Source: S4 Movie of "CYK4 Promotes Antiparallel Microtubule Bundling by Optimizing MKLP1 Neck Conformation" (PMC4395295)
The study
Centralspindlin is a 2:2 complex of the kinesin-6 MKLP1 (ZEN-4 in C. elegans) and the non-motor subunit CYK4 (CYK-4). The authors use high-speed atomic force microscopy (AFM), FRET and in vitro assays to ask how CYK4 contributes to microtubule bundling.

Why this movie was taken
It images the complex of full-length C. elegans ZEN-4 tagged with monomeric Azami Green (Z775mAG) and CYK-4 residues 1-120 (C120), co-expressed in bacteria, purified and adsorbed on mica in aqueous buffer (25 mM KCl). No cells or microtubules are present. Left panel: height above the mica, brighter orange is higher. Right panel: the same image with the authors' domain assignment in pseudocolour: yellow, ZEN-4 motor domains; cyan, ZEN-4 neck region; magenta, ZEN-4 coiled coil and tail linker; green, ZEN-4 C-terminal domain plus mAG; red, CYK-4 coiled coil. Field about 60 x 60 nm, one frame per 200 ms, printed clock 0.20 to 27.60 s. Scale bar 20 nm.

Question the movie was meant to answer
How are the parts of the complex arranged, and does their arrangement change over time?

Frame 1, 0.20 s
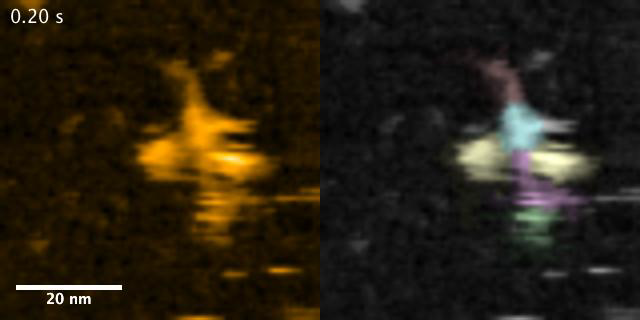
Centralspindlin holds antiparallel microtubules together in the central spindle of dividing animal cells. Two ZEN-4 chains pair through a coiled coil, and each motor domain joins it through a neck that is unusually long for a kinesin. Two CYK-4 chains bind this neck region through their N-terminal segments, which C120 retains; the C-terminal GAP domain is absent. With no microtubules to walk on or crosslink, the movie can test only the complex's own architecture and flexibility: do the motors swing freely, or does the CYK-4-bound neck hold them in place?

The complex begins spread out. By the authors' assignment, the two motor domains sit on opposite sides of the axis, their centres roughly 14 nm apart. They lie slightly to the tail side of the compact neck, flanking the start of the ZEN-4 coiled coil. The CYK-4 coiled coil projects from the neck in the opposite direction, so the two coiled coils run roughly antiparallel from a central hub. The ZEN-4 C-terminal domain with mAG looks broken into streaks, as does the nearby linker, probably because they shift between successive scan lines and are only loosely held on the mica. One frame cannot show whether the motor positions are stable or transient.

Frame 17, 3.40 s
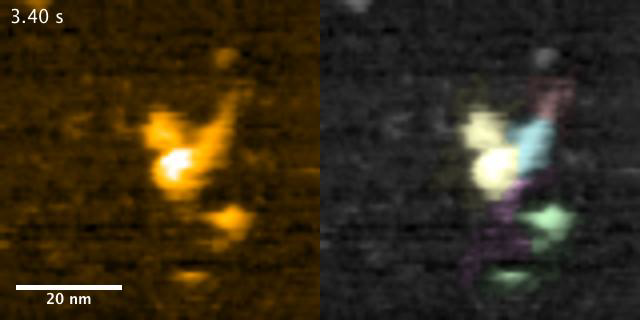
The motors hold opposite sides for about 3 s, then switch. Through 3.20 s the two ZEN-4 motor domains stay on opposite sides of the neck, so the spread state is stable on this timescale. It is not rigid: the taller motor slides along its side, for instance by about 7 nm between 2.40 and 2.60 s. By 3.40 s both sit on the same side, their centres only about 7 nm apart. The taller motor probably crossed the axis, but its route is not resolved. The hub moved first: at 3.20 s, with the motors still apart, the neck has already tilted and the CYK-4 coiled coil leans the other way, so the hub probably reoriented on the mica and may have helped the motor across. Without microtubules, thermal motion is the likely driver, though the scanning tip could have contributed. A long dwell and an abrupt change of side argue against continuous free swinging across the neck and suggest that it allows a few preferred motor positions.

The tail behaves differently: the C-terminal domains with mAG often separate into two bodies that shift continually, as expected on flexible linkers.

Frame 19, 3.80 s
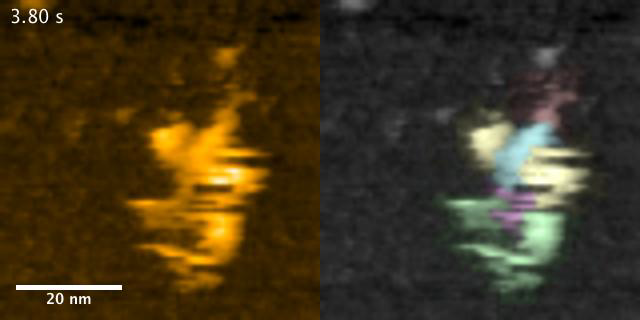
The switch is reversible: the complex returns to a spread arrangement after at most about 0.6 s with both motors on one side. At 3.60 s the two ZEN-4 motor domains were still packed together; by 3.80 s the taller one has crossed to the opposite side of the neck, restoring a separation of roughly 14 nm. Its partner, the neck and the base of the CYK-4 coiled coil stay nearly in place, so this looks like one motor moving relative to the hub rather than the whole complex rolling over.

The relocated motor is broken into streaks, so it is probably still shifting between scan lines and not yet settled. That qualifies the idea of a few preferred positions: a motor can also be loosely mobile. The neck probably acts as a flexible tether, although tip contact could have dislodged the motor. The C-terminal domains with mAG also streak and now lie close to this motor, making the boundary between them uncertain.

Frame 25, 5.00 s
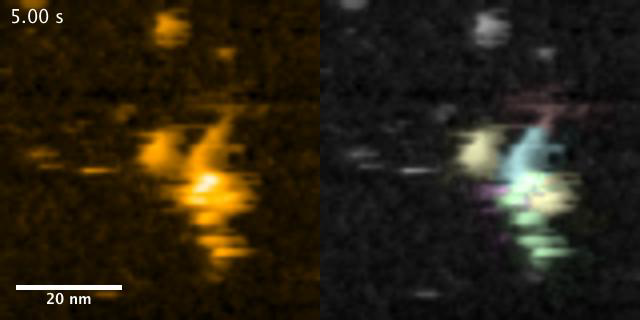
The complex stays spread for the whole 1.2 s, so the return at 3.80 s was not a passing excursion. The two ZEN-4 motor domains nevertheless behave differently. One stays compact beside the neck, whereas its partner keeps to the opposite, tail-facing side but alternates between a compact body and streaks, ending roughly 16 nm away. Its streaking at 3.80 s was therefore not simply a motor about to settle: it remains mobile within the spread state. Uneven adhesion to mica could explain the asymmetry as well as a difference in how the neck holds each motor.

The C-terminal domains with mAG range much farther. They separate by about 17 nm at 4.60 s, then by 5.00 s the authors' assignment places part of this material against the neck and mobile motor. The flexible linker probably let a C-terminal domain fold back, but the overlap makes the assignment uncertain, and contact need not mean binding. The CYK-4 coiled coil also wavers distally while its base stays at the neck.

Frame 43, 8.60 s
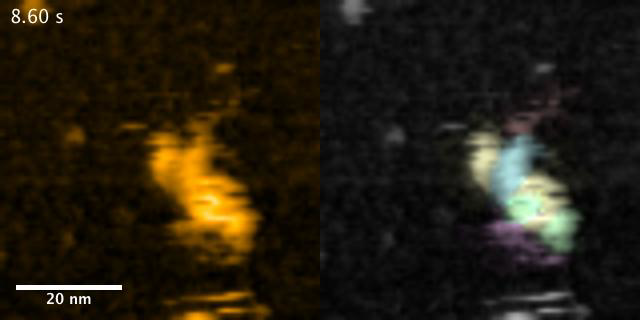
The motors stay on opposite sides of the CYK-4-bound neck throughout these 3.6 s, so the spread state outlasts the brief same-side excursion. The hub is not fixed, however. The neck and CYK-4 coiled coil, tilted toward the mobile motor's side since 3.20 s, swing back between 5.20 and 5.60 s, then tilt that way again at 7.40–8.20 s. This pivot is therefore reversible and need not change the motors' sides. The motor domains are about 15–18 nm apart until 6.80 s, mostly about 12–15 nm from 7.00 s onward. Much of this change comes from the compact motor, which earlier stood off from the neck, at times with a thin, low bridge between them, and now lies against it. The bridge is probably an extended part of the neck, letting each motor shift without losing its side.

The ZEN-4 C-terminal domains with mAG roam more widely. One lies between the compact motor and the neck at 6.20 s, then across the neck by 6.80 s, while the other is over 20 nm away. From 7.40 s most assigned C-terminal material lies near or tailward of the mobile motor. These changing neighbours argue against one fixed docking site and fit a flexible linker, although identities remain uncertain where bodies overlap.

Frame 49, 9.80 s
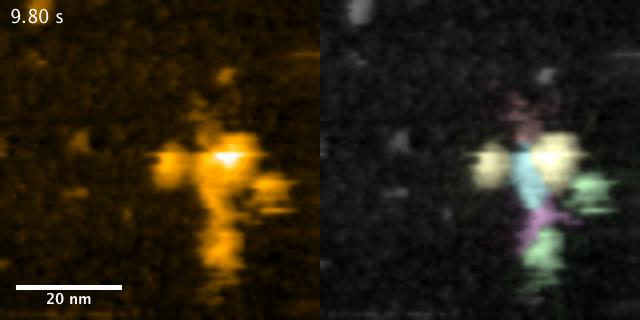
The mobile ZEN-4 motor now swings along the neck rather than across it. Through 9.20 s it sits at the neck's tail-facing end. At 9.40 s it appears beside the neck, roughly level with its partner, then slips back tailward at 9.60 s and returns by 9.80 s. Each step covers about 5–8 nm within one frame, while the compact motor shifts only a little and the pair stays about 12–15 nm apart. A flexible neck segment probably permits this swing while limiting reach, although tip contact could contribute. At 9.40 s a C-terminal domain occupies the motor's former place, so identities could be confused there; at 9.80 s that place is clear, making real motor movement more convincing.

The C-terminal domains with mAG keep roaming, one briefly reaching the compact motor's side at 9.20 s. By 9.80 s they are separate, one below the ZEN-4 stalk and one near the mobile motor, exposing the stalk opposite the CYK-4 coiled coil and supporting the hub layout.

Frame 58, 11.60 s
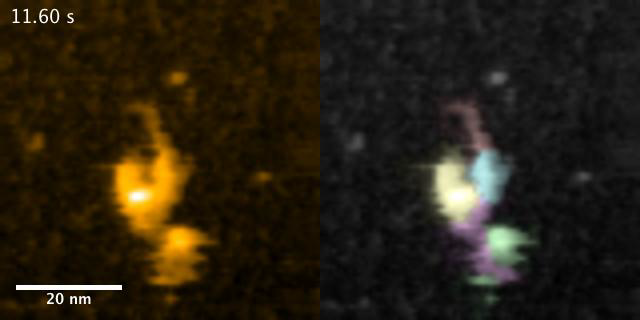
The complex switches back to having both motors on one side, so the earlier excursion was not a one-off. The ZEN-4 motors stay spread through 10.20 s, then the mobile one slips to the tail-facing end of the neck, where it streaks until 11.00 s. By 11.20 s it has joined the compact motor on the other side, and by 11.60 s their centres are only about 5 nm apart. It probably swung around the tail-facing end of the neck, although the crossing falls between two frames. Measured against fixed specks on the mica, the neck and compact motor move only 1–2 nm; the overall displacement at 11.60 s is field drift. Unlike the first switch, this one follows no large reorientation of the hub, which favours a flexible connection to this motor.

The CYK-4 coiled coil now resolves as a curved thread still rooted at the neck. One C-terminal domain crosses beneath the stalk and ranges far out before returning near its partner.

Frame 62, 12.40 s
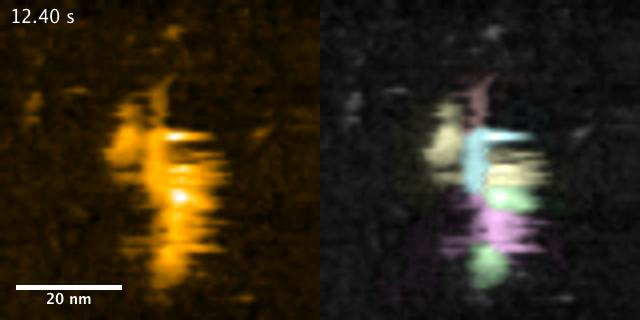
The complex reopens: the mobile ZEN-4 motor returns to the opposite side of the neck, ending a second same-side excursion of about 0.8–1.2 s. The motors stay packed together through 12.00 s, when the group extends toward the tail. By 12.20 s the mobile motor sits across the neck's tail-facing end, about 12 nm from its partner, and at 12.40 s it remains on that side as streaks about 14 nm away. This position supports the suggested route around the tail end, although the crossing falls between frames. The compact motor and neck barely move once the field drift at 12.40 s is discounted.

Both excursions were brief compared with the roughly 7 s of spread arrangement between them, so the neck or its adhesion to mica probably favours separated motors; two events are too few for rates.

The C-terminal domains keep roaming, one apparently reaching about 17 nm from its partner at 12.20 s. At 12.40 s the tallest body is assigned to a C-terminal domain touching the mobile motor, so their identities could be confused.

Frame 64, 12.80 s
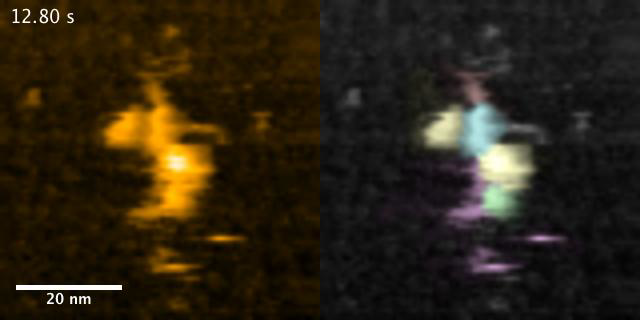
The complex stays spread, and its mobile ZEN-4 motor becomes better defined. Broken into streaks at 12.40 s, this motor tightens into a nearly continuous body by 12.80 s, on its own side of the neck's tail-facing end and about 13–15 nm from the compact motor. It has probably slowed relative to the scan lines, through firmer contact with the neck or mica, so loose and more settled states can alternate without a change of side. The tallest body is now assigned to this motor rather than a C-terminal domain, keeping their identities uncertain.

The two C-terminal domains diverge. One stays against the mobile motor, while the other appears as distant streaks about 18 nm from it at 12.60 s, then is no longer identified. It has probably moved beyond the imaged field or too fast to trace; linker fragments still visible below the stalk argue against simple loss of the tail. Such independent reach again fits long, flexible linkers. A thin arc beside the neck is unassigned and could be an extended neck segment.

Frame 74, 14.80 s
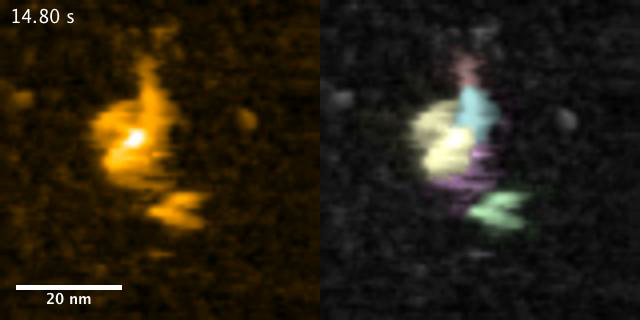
The complex starts to toggle rapidly: in these two seconds it closes three times and reopens twice. The mobile ZEN-4 motor loosens into streaks at 13.20 s, still on its own side. At 13.40 s a crossing is partly caught: the motor appears within a single scan as a tall body beside its partner and as a thin streak across the neck, just past its tail-facing end. Whichever way the scan ran, the jump took a small part of 200 ms, and the streak supports the route around the tail end. The motors stay together through 13.80 s, are about 15 nm apart at 14.00 s, together again at 14.20–14.40 s, about 12 nm apart at 14.60 s and packed 6–7 nm apart at 14.80 s. The compact motor, neck and CYK-4 base keep their layout through every switch, as expected if a flexible neck segment tethers the mobile motor. Both states now last well under 1 s, so the neck does not hold the motors apart as firmly as the earlier 7 s dwell suggested.

The lost C-terminal domain reappears as distant streaks, more than 20 nm from its partner at 13.80 s, ruling out permanent loss. By 14.80 s the C-terminal material forms two lobes near the stalk, either both domains or one shifting between scan lines.

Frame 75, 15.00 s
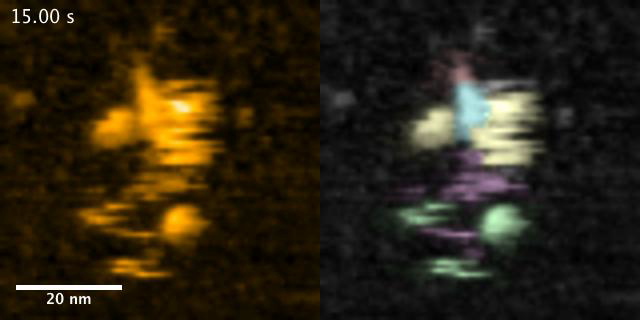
The complex reopens within one frame, ending a same-side visit seen only at 14.80 s and so lasting under 0.4 s. The mobile ZEN-4 motor leaves its partner and reappears as streaks on the opposite side of the neck, about 13 nm away, while fixed specks show little drift and the compact motor, neck and CYK-4 base shift only 1–2 nm. A flexible neck segment again explains this best, although the route is not resolved. All five same-side excursions have now reversed. The spread state is still the commoner one overall, but since 13.40 s same-side frames have outnumbered spread ones.

The mobile motor is far from settled. Its streaks span about 15 nm along the neck, more than one motor should cover, so it probably moved while being scanned.

The C-terminal material also separates into one compact body and streaks in two places up to about 15 nm away. Only two such domains exist, so the streaks are probably one domain caught twice, and the two lobes at 14.80 s may likewise have been one domain shifting.

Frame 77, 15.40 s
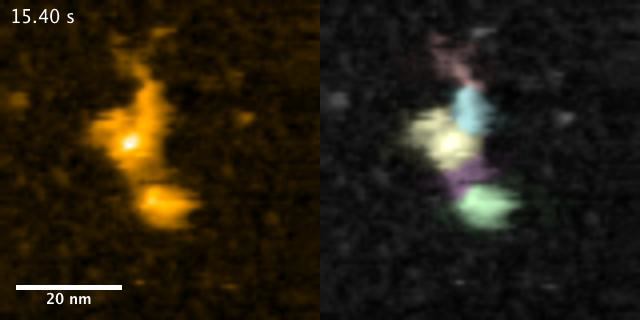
The complex closes again: the mobile ZEN-4 motor rejoins its partner on one side of the neck, for a sixth same-side arrangement. At 15.20 s little of this motor remains on its own side, only a low wedge against the neck and one thin streak near the tail-facing end. It was probably moving too fast to trace or had partly left the mica, and the wedge may be extended neck. By 15.40 s a tall body sits between the compact motor and the neck's tail-facing end, about 5 nm from its partner's centre. The neck and fixed specks hardly move, again favouring a flexible tether.

This reopening lasted under about 0.6 s, so spread dwells range from fractions of a second to about 7 s. My preference for the spread state should be held loosely.

With the motor gone, the ZEN-4 stalk shows briefly as a thin, straight rod. The C-terminal material gathers into one body about 11 nm wide by 15.40 s, probably both domains together.

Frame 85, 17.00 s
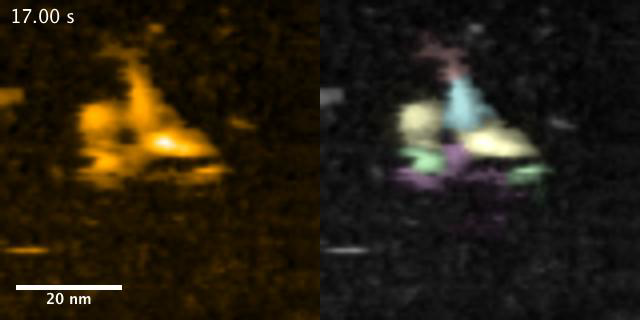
The complex reopens, ending its sixth same-side arrangement after roughly 1.4–1.8 s. The mobile ZEN-4 motor stays packed against its partner through 16.80 s, apart from streaks about 10 nm away across the neck's tail-facing end at 15.60 s. These streaks appear in the same scan as its body, so they are probably a failed crossing, although C-terminal material could also explain them. By 17.00 s the motor, still the tallest body, sits on the opposite side, about 13–15 nm from its partner. The neck shifts little, again pointing to a flexible tether. Since 13.40 s the same-side state has occupied most of the time, so neither arrangement is clearly favoured.

The single C-terminal body separates by 16.00 s, supporting the view that it held both domains. They then range about 16–26 nm apart, with linker streaks between them at times, and end below different motors. The opened gap leaves only a thin bridge from the compact motor to the neck, probably extended neck.

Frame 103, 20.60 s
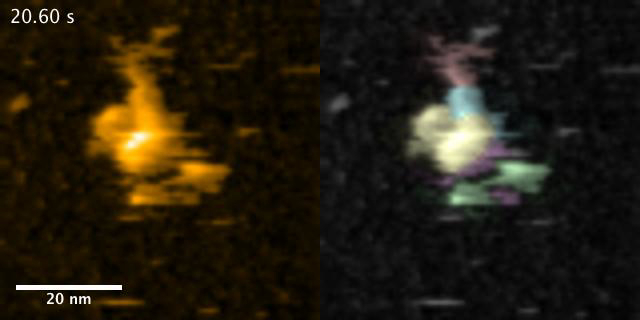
The complex keeps toggling between its two arrangements, now with longer same-side dwells. The ZEN-4 motors remain spread through 17.60 s, share one side continuously from 17.80 to 19.20 s, are apart again by about 14–16 nm at 19.40–19.80 s, then lie together from 20.00 to 20.60 s, roughly 6–7 nm apart. The 17.80 s visit lasts about 1.4–1.8 s, like the one before it and longer than the earliest ones. The neck and CYK-4 base keep their layout throughout, again favouring one flexibly tethered motor over a rolling hub.

At 19.40 s the mobile motor appears as two tall bodies about 6 nm apart along the neck. Only one such motor exists, so it probably jumped during the scan. By 20.60 s it overlaps the neck's tail-facing end; faint streaks beyond it may be displaced neck or a partial crossing.

The C-terminal domains roam independently, one reaching nearly 30 nm from the neck at 18.20 s and about 35 nm by 19.00 s, before both return near the stalk region. The distal CYK-4 coiled coil looks branched by 20.60 s, probably through motion, though partial fraying is possible.

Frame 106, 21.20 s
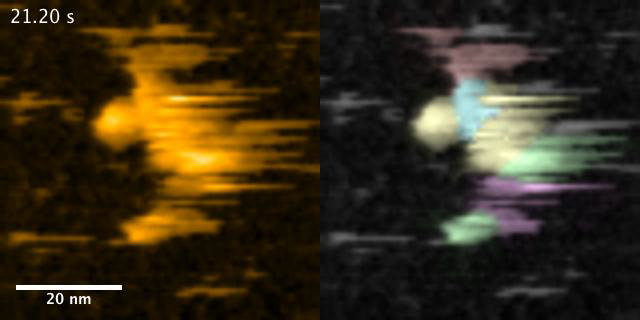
The complex reopens: the mobile ZEN-4 motor stays with its partner through 21.00 s, about 6–9 nm away and overlapping the neck's tail-facing end, then appears across the neck by 21.20 s, roughly 12–13 nm from it. This same-side visit lasted at least 1 s. A tall spot marks the pair throughout it, so the motor probably rides partly over the neck or its partner while packed there; nothing in its height sets 21.00 s apart as the start of the crossing, which is not resolved. The compact motor becomes a separate round body again and the CYK-4 base stays rooted, as expected for one motor on a flexible neck tether.

Long streaks at 21.20 s also trail from mica specks and the CYK-4 coiled coil, so they partly reflect poor tip tracking and cannot measure how mobile this motor is.

At 21.00 s C-terminal material is assigned to more than two places, so at least one domain was probably caught repeatedly while moving. By 21.20 s one domain lies against the mobile motor and the other about 19–22 nm away, below the stalk.

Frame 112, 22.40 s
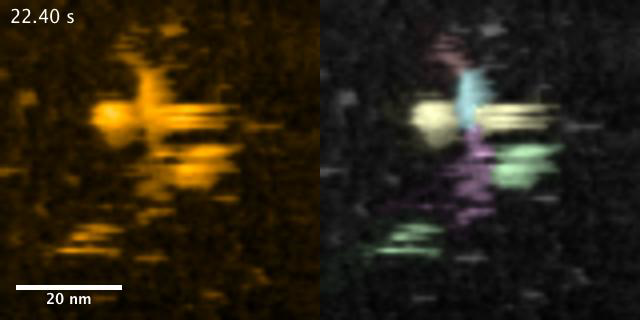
The complex stays spread wherever its parts can be assigned, and the mobile ZEN-4 motor swings along the neck rather than across it. At 21.40 and 21.60 s poor tip tracking smears this side and the authors leave most of it unassigned, so a brief crossing cannot be excluded. From 21.80 to 22.00 s the motor is pressed against the neck's tail-facing end, about 10–12 nm from its partner, with a very tall spot where it probably overlaps the neck or a C-terminal domain. By 22.40 s it lies level with its partner, about 15 nm away. It remains streaky although mica specks are now clean, so real mobility on a flexible neck tether is more convincing than at 21.20 s.

The C-terminal domains pull apart again. One stays near the mobile motor while the other jumps about 19 nm in the last frame to the compact motor's side, ending some 26 nm from its partner. That exposes the ZEN-4 stalk opposite the still-rooted CYK-4 coiled coil, supporting the hub layout.

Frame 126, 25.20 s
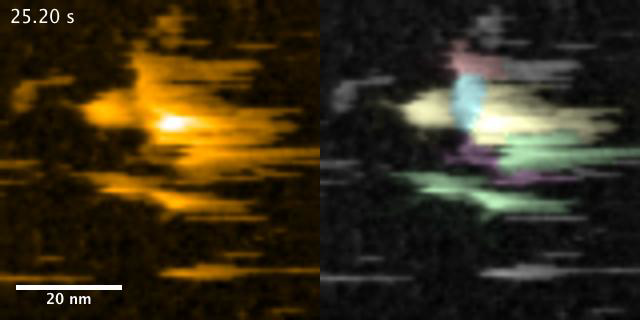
The complex stays spread throughout these 2.8 s. The mobile ZEN-4 motor first draws in to about 10–12 nm from its partner at 22.60–23.00 s, then mostly returns to about 13–14 nm, so the neck lets the separation breathe without a change of side. From 22.80 s it mostly rests against the neck's tail-facing end, where a very tall spot recurs. At 24.20 s both C-terminal domains are assigned more than 10 nm away, yet the spot persists, so the motor probably rides on the neck or stalk base. At 23.80 s, however, the authors assign the spot to a C-terminal domain, so identities can still swap.

The compact motor is mobile too: at 24.20 s it shrinks to a wedge against the neck, then is round again by 24.80 s. Probably both neck connections flex, although only the other motor switches sides.

The C-terminal domains are mostly about 10–20 nm apart, while the CYK-4 base stays rooted. Trailing streaks at 25.20 s also affect mica specks, so poor tip tracking prevents judging mobility there.

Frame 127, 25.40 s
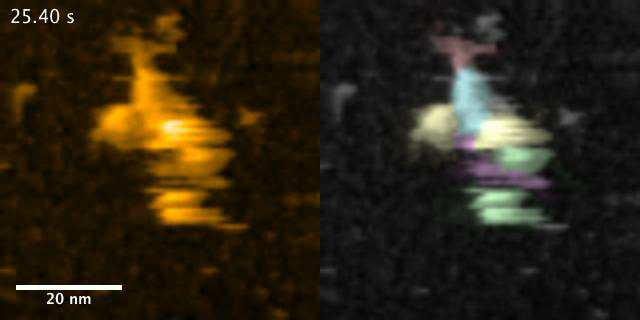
The complex stays spread, and with the mica specks sharp again its state can be judged: the long trails at 25.20 s were mostly poor tip tracking, not a burst of motion. The mobile ZEN-4 motor still has a ragged outer edge beside clean specks, so it is probably really fluctuating, about 11–15 nm from its partner. Its tall spot stays within about 1 nm against the neck's tail-facing end, while both C-terminal domains are assigned elsewhere, again favouring a motor resting partly on the neck or stalk base. A low, unassigned wedge joins it to the neck and may be extended neck. The compact motor is round and has slipped only 2–3 nm tailward.

The C-terminal domains lie about 9–10 nm apart, one against the mobile motor and one below the stalk, with linker streaks between. The CYK-4 base stays rooted, but its distal end forks again, as at 20.60 s. That makes partial fraying of the coiled coil more plausible, although motion during the scan could still split it.

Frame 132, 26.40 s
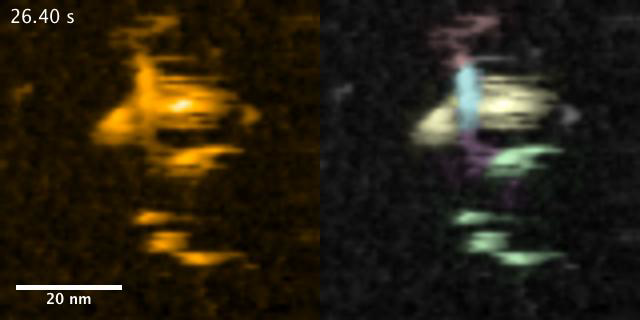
The complex stays spread, while its mobile ZEN-4 motor rocks along the neck. It rests against the neck's tail-facing end through 25.80 s, shifts about 5 nm to lie beside the neck at 26.00 s, returns by 26.20 s and is beside it again at 26.40 s. Mica specks move only about 1 nm. The motors vary from roughly 11 to 17 nm apart without crossing, again fitting a flexible neck tether. The tall spot vanishes at 26.00 s, then reappears and moves with the motor by 26.40 s, so it is not simply a fixed overlap at the stalk base, as I had favoured. The compact motor stands off at 26.00 s, then becomes a wedge against the neck.

One C-terminal domain stays just tailward of the mobile motor; its partner ranges about 11–20 nm away. The partner's three staggered fragments at 26.40 s are probably one domain moving during the scan.

The CYK-4 distal fork disappears at 25.60 s and branching returns by 26.20 s. A nearby mica speck may contribute, so stable fraying looks less likely.

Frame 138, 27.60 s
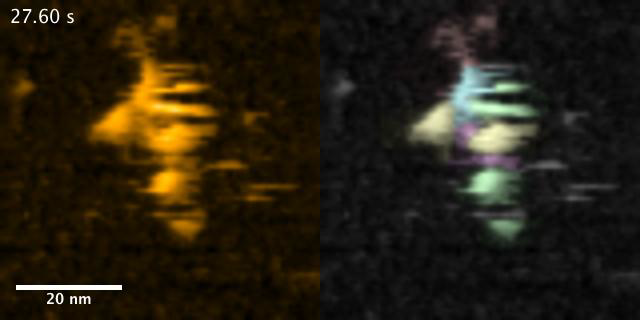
The complex ends the movie still spread. The mobile ZEN-4 motor rocks along its side of the neck, from the tail-facing end at 26.60 s to beside the CYK-4 end by 27.00 s, about 13 nm from its partner. Its tall spot travels with it.

At 26.60 s the C-terminal domains lie about 25 nm apart, with thin linker threads trailing from the stalk toward both, the most direct sign yet of long, flexible linkers. The domains meet below the stalk by 27.00 s, merge, then separate. By 27.60 s one is assigned beside the neck and the motor to the tail-facing end. That may be a mislabelled pair, because a C-terminal domain occupied the motor's new place at 27.40 s.

Overall, the CYK-4-bound neck is a stable hub with one motor toggling repeatedly between two sides and flexible tails. Such reach could help motors find differently placed microtubules, but none is present to test this, and mica may explain the motors' asymmetry.

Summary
Centralspindlin behaves as a persistent hub with mobile parts. Two ZEN-4 chains meet at the CYK-4-bound neck; the ZEN-4 stalk and CYK-4 coiled coil leave it in roughly opposite directions, with a motor domain on each side in the spread state (0.20 s). One motor stayed on its side of the neck, shifting only modestly. The other moved along the neck (9.20–9.80 s) and joined its partner on one side in eight visits: at 3.40–3.60, 11.20–12.00, 13.40–13.80, 14.20–14.40, 14.80, 15.40–16.80, 17.80–19.20 and 20.00–21.00 s. Same-side visits lasted from under 0.4 s to about 1.8 s, and about a quarter of assigned frames show them. From 21.20 s the motors were spread wherever they could be assigned. At 13.40 s a crossing was partly caught past the neck's tail-facing end. The neck and CYK-4 coiled coil tilted at 3.20 s, just before the first crossing, then swung back by 5.60 s and tilted again at 7.40–8.20 s without one. Later crossings needed no such pivot. The C-terminal domains with mAG roamed throughout, up to about 35 nm from the neck. Thermal motion on a flexible neck segment is the likely cause, but the tip and mica could contribute.

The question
The movie answers this partly. The arrangement is clear under the authors' assignment: a central neck, two roughly opposed coiled coils, motors at the neck and C-terminal domains usually beyond the stalk (0.20, 9.80 s). It changes over time: the motors are spread at 0.20 s, together at 3.40 s, apart at 3.80 s, together at 11.60 s, apart at 14.00 s, together at 14.80 s and apart at 15.00 s. The hub persists while a motor and the tails move. Identities are uncertain where bodies overlap (23.80, 27.60 s), and smearing limits 21.20–21.60 s. In other work, CYK4 binding to the neck makes the motor configuration less flexible and hinders both motors from binding one microtubule (PMC7876049). This movie alone cannot show that: it follows one molecule on mica, without microtubules. A companion movie of ZEN-4 without CYK-4 also shows motors typically about 12 nm apart, so separation alone does not reveal CYK-4's contribution.

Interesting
1. Only one motor switches sides, and six of its eight same-side visits fall between 13.40 and 21.00 s. The two neck connections might differ, or one motor might stick to mica. The asymmetry is clear in this molecule; its cause is not. Track many molecules at different salt, surface charge and tip force, and compare with single-molecule FRET between motors in solution.

2. A thin, low bridge sometimes joins the compact motor to the neck (5.60–5.80, 17.00 s). An extended neck segment could act as its tether. Confidence is moderate, as the bridge is near the resolution limit. Shorten or stiffen that segment and measure motor separation and switching.

3. The distal CYK-4 coiled coil often looks forked (20.60, 25.40, 27.60 s). Its end may fray, perhaps because C120 is truncated. Confidence is low, because the fork nearly disappears at 25.60 s and motion or a mica speck could mimic it. Image longer CYK-4, or C120 with a disulfide locking its end.

